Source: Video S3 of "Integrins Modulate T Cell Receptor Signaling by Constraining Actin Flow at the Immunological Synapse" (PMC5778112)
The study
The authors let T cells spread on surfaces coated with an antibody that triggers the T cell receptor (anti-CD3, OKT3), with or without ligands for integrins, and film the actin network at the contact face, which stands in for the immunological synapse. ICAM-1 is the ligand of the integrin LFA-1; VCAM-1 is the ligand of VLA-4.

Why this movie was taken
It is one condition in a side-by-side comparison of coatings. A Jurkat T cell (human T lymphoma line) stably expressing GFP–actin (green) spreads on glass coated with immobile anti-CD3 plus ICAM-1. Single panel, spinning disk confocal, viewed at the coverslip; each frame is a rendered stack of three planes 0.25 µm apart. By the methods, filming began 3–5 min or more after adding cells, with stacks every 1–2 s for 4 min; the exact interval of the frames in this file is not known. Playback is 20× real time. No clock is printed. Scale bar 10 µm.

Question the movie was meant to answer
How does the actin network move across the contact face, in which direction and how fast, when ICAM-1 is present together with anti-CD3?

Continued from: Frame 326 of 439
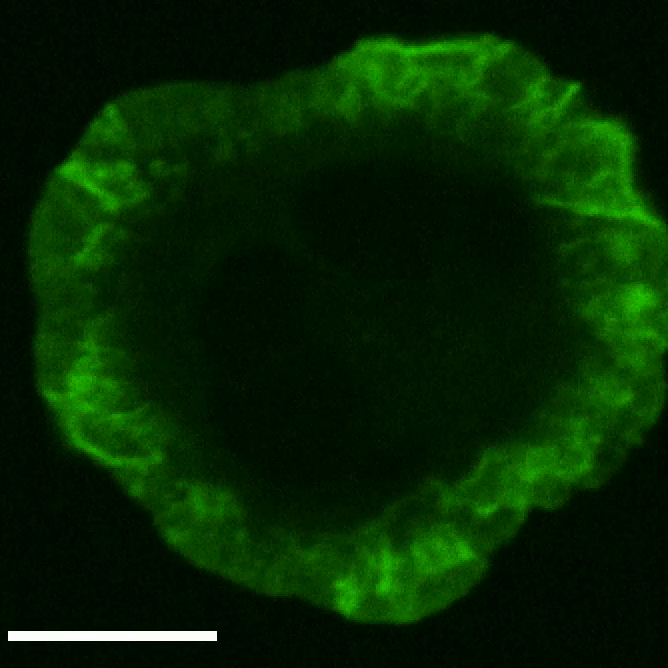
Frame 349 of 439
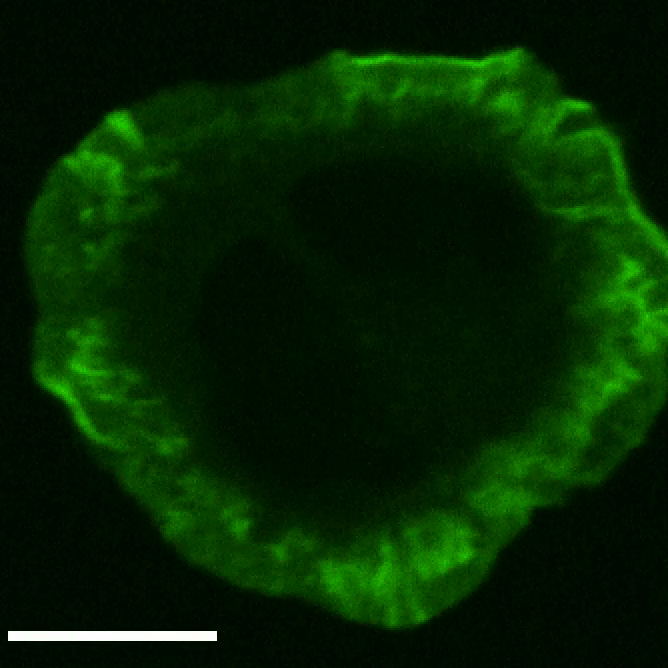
The T cell tightens several margin segments at once, so that in these places edge retraction adds to the inward flow that runs, at about 0.6 µm for this interval, around the whole rim. Along the top, the margin steadily retracts by up to about 1 µm while its actin cable lengthens and straightens between two corners, and the meshwork beneath it thins. That shape suggests tension between adhesive points, with myosin II a possible puller and LFA-1 a possible anchor, though reduced Arp2/3 assembly could contribute. The lower-left edge also draws in, by up to 0.9 µm, as a concave cable replaces the looped bundle. On the left, bottom and lower right, the edge holds while actin behind it moves inward, so retraction does not explain the motion there.

On the upper right flank, the concave cable extends past the long bundle's outer end. The bundle shortens from outside as its inner end stays near the inner margin, so the edge probably overruns its foothold. Just above, the short spike bends late into a hook around an actin-poor slit, as slack or folded membrane would.

At the upper-left corner, one edge bundle thickens into a wedge, another foothold gathering actin, while its neighbour breaks up and thin strands persist deeper. At the right, the slipped V's rounded remnant fragments into branching strands as it moves inward.

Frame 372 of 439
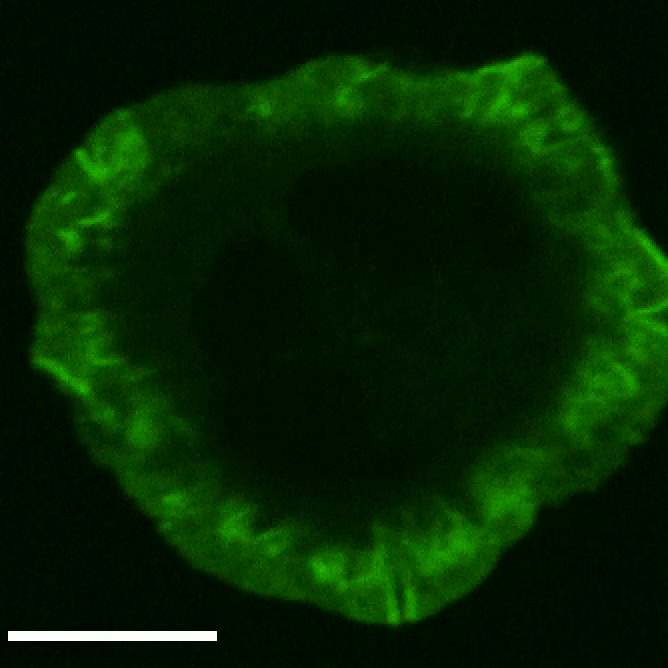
The T cell releases the margin cables it had just tightened, and it does so without springing outward. Along the top, the cable dissolves from its middle over the second half of the interval. The margin there still sags inward by roughly 0.5 µm, so restraint by the cable alone does not set edge position; continuing inward flow with weak Arp2/3 assembly probably draws it in. The upper right edge retreats by a similar amount. The top cable's left remnant tilts inward as a dim sheet forms outside it. The lower-left cable shortens to a straight segment, and a thin sheet fills the margin beside it.

Across the rim, the network moves inward by about 0.6 µm whether or not the edge retreats. On the upper right flank, the slit beneath the hook narrows, the spike retracts and the edge smooths, while the long bundle fades near the inner margin. At the upper-left corner, the loaded wedge spreads into a rounded mass: its middle shifts about 0.5 µm and its inner border about 1 µm deeper behind a nearly steady edge, another slip consistent with retrograde flow.

At the bottom, two parallel radial bundles sharpen across the outer band around a narrow actin-poor slit, probably a fold or new foothold. LFA-1 could anchor their outer ends.

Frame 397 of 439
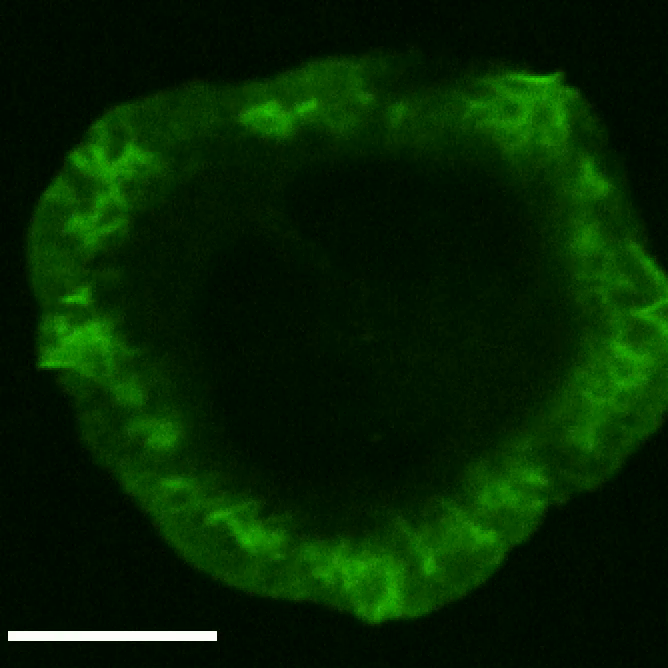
The T cell continues its retrograde flow, about 0.7 µm inward around nearly the whole rim, now with most of its margin relaxed. The upper right flank shows it plainly: a patch near the edge drifts steadily 0.7–0.8 µm inward and along the band, while a dim actin sheet widens outside it. The margin beyond holds, and toward the corner it advances by about 0.3 µm, so retraction cannot explain the drift. Arp2/3-driven assembly at the rim, coupled to flow, probably does.

Local tension adds to the flow at the upper-right corner, where the margin cable straightens and shifts inward with its edge while strands behind it gather into a mesh. On the left, the lower edge cable thickens midway into a dense wedge whose tip hardly slips, another foothold loading with actin. At the bottom, the slit between the parallel bundles closes by the middle of the interval and they blur into one mass at the edge, as a collapsing fold would, though filament merging is possible. At the upper left, the rounded mass breaks into branching strands that join the patch beneath while drifting a little deeper.

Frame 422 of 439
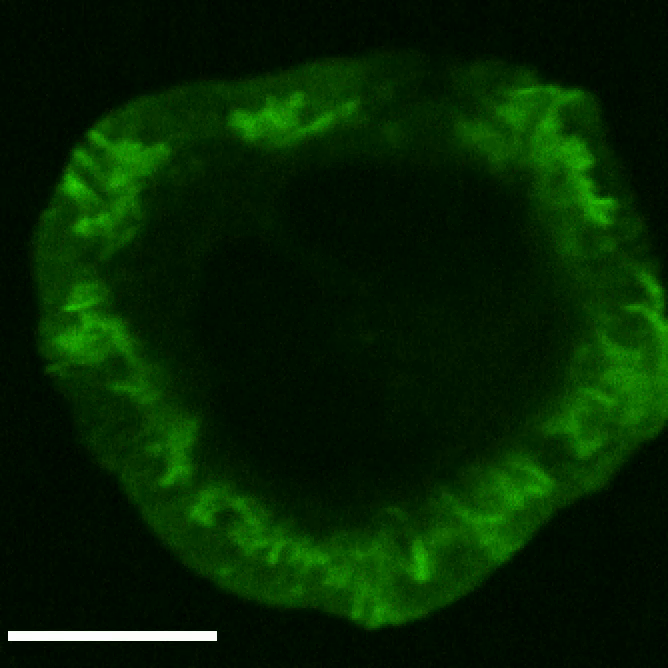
The T cell is sorting its dense actin into a deeper ridge behind a dim rim, combining continued inward flow of nearly 0.8 µm with sideways joining. Along the lower left, patches shift inward by about 0.9 µm and link into a chain while the margin holds or advances by up to 0.4 µm, as retrograde flow fed by rim assembly, probably Arp2/3-driven, would produce. The actin-loaded wedge on the left then gives way: its edge cable shrinks to a remnant and the dense actin moves nearly 1 µm deeper, while the corner above retracts by up to 0.5 µm. This fits another slipped foothold, perhaps LFA-1-based.

On the upper right flank, the patch keeps drifting inward, by about 0.5 µm, while it extends over 1 µm along the band and joins the corner mesh in a jagged ridge. The corner cable moves inward as a dim sheet appears outside part of it, so that shift is no longer simply edge retraction.

At the upper left, short parallel bundles form at the edge, probably new footholds or folds. At the lower right, notches between lobes fill in.

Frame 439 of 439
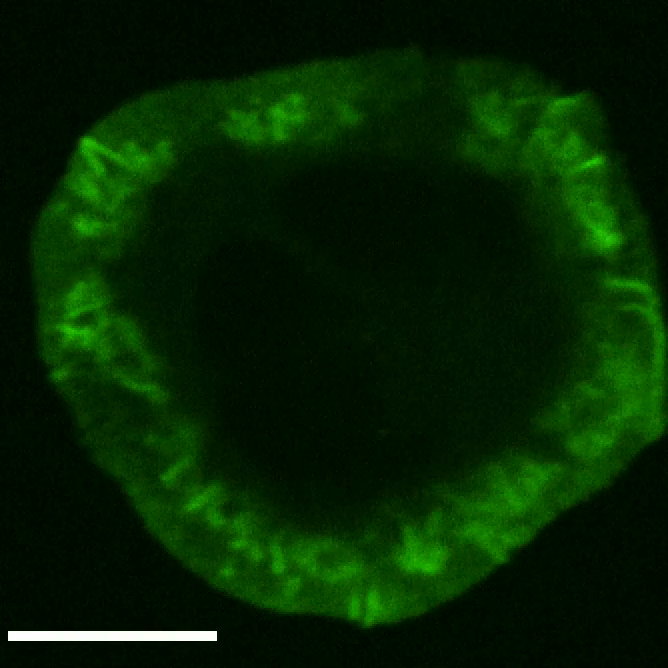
The T cell ends the movie with its actin still flowing inward, by about 0.5 µm in this short interval, and its edge still being rebuilt. The flow is several times larger than the sideways motion at most sites. On the upper right flank, where sideways change is clearest, the jagged ridge breaks up as its lower end spreads about 1 µm along the band, and a sharp rod appears across it midway and persists. The margin outside advances slightly, probably through Arp2/3-driven assembly.

At the right edge, a bundle lying along the margin swings steadily to point inward, its inner end reaching 1–2 µm deeper while a thin cable sharpens along the rim below. Pivoting about an edge foothold, perhaps LFA-1-based, with flow drawing the free end in, would do this. At the upper-left corner, parallel bundles converge on one edge point, while the lower-left chain moves on inward as it separates into short rods.

Across the movie, inward flow is continuous and nearly rim-wide under a nearly constant contact area, with edge footholds as local exceptions. An LFA-1 clutch could both slow the network as a whole and grip it at such points, but this movie alone cannot isolate ICAM-1's effect; other coatings are needed.

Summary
The T cell turns receptor and integrin contact into a ring of actin that flows continuously toward an actin-poor centre. In T cells generally, TCR signalling drives Arp2/3 assembly at the rim, myosin II helps pull the network inward, and integrins can act as a clutch. Only actin is labelled here, so these roles are inferred. Times are frame numbers because the interval is unknown.

The cell is already spread in frame 1 and keeps a contact of about 30 by 28 µm (645–683 µm²) to frame 439. Edge assembly must therefore replace actin that moves inward and is lost near the inner margin. Flow hardly varies over time, but structures at the edge do. Early on (24–119), diffuse patches condense into bundles as they are carried in; the lower right lags until about 140. From 140 to 263, bundles dissolve and re-form, while the lower-left margin fills a cleft and then retracts. From 285 to 349, footholds load with actin and the edge draws in between them beneath cables, which release by about 372. Flow with a mostly steady edge then continues to the end.

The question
With ICAM-1 present, actin moves centripetally around nearly the whole contact. Deeper than about 2 µm from the edge, 96% of sampled places move inward in any interval, with a median of 27 nm per frame (middle half 18–35), and sideways motion is typically 6–10 nm per frame. The rate is 24–31 nm per frame in every interval and shows no clear slowing across the band. Edge retraction adds to it only locally (308–372).

True speed depends on the interval. At 1–2 s per frame it would be about 13–27 nm/s; if the file spans only 4 min, about 50 nm/s. Jurkat GFP–actin on mobile anti-CD3 averaged 88 nm/s (PMC2912367). In the companion movies, actin steps about 110–145 nm per frame in the outer band on anti-CD3 alone, and 20–55, slowing with time, on anti-CD3 plus VCAM-1. This suggests braking by ICAM-1, but intervals may differ between files and each condition is one cell.

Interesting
1. Standing footholds sit in a moving network. Edge bundles keep their outer tips for tens of frames while neighbouring actin flows past, then thicken and are carried inward (43–94, 140–164, 349–372). The pattern is fairly secure, the cause is not: LFA-1 grip, tip growth matching flow, or folds could each do it. In primary T cells, integrin engagement slows flow across the whole network, away from the adhesions (PMC6156151), so grip need not be patchy. Image talin or open LFA-1 with actin, and block LFA-1.

2. Sharp bundles are mostly radial or lie along the edge, and no continuous concentric arc lines the inner margin (119, 326, 439), whereas the VCAM-1 companion cell has a distinct inner ring. Formin-built, myosin-organised arcs may be weak or hidden here. Confidence is moderate. Structured-illumination or TIRF imaging with myosin II, plus formin inhibition, would test this.

3. A faint central spot stays nearly in place (1, 119, 241), and a thin line runs between two darker areas (clearest in 119). The spot might be centrosomal actin, and the dark areas nuclear lobes excluding cytosol. Confidence is low, because the signal barely exceeds background. Co-label the centrosome and DNA, and image deeper planes.

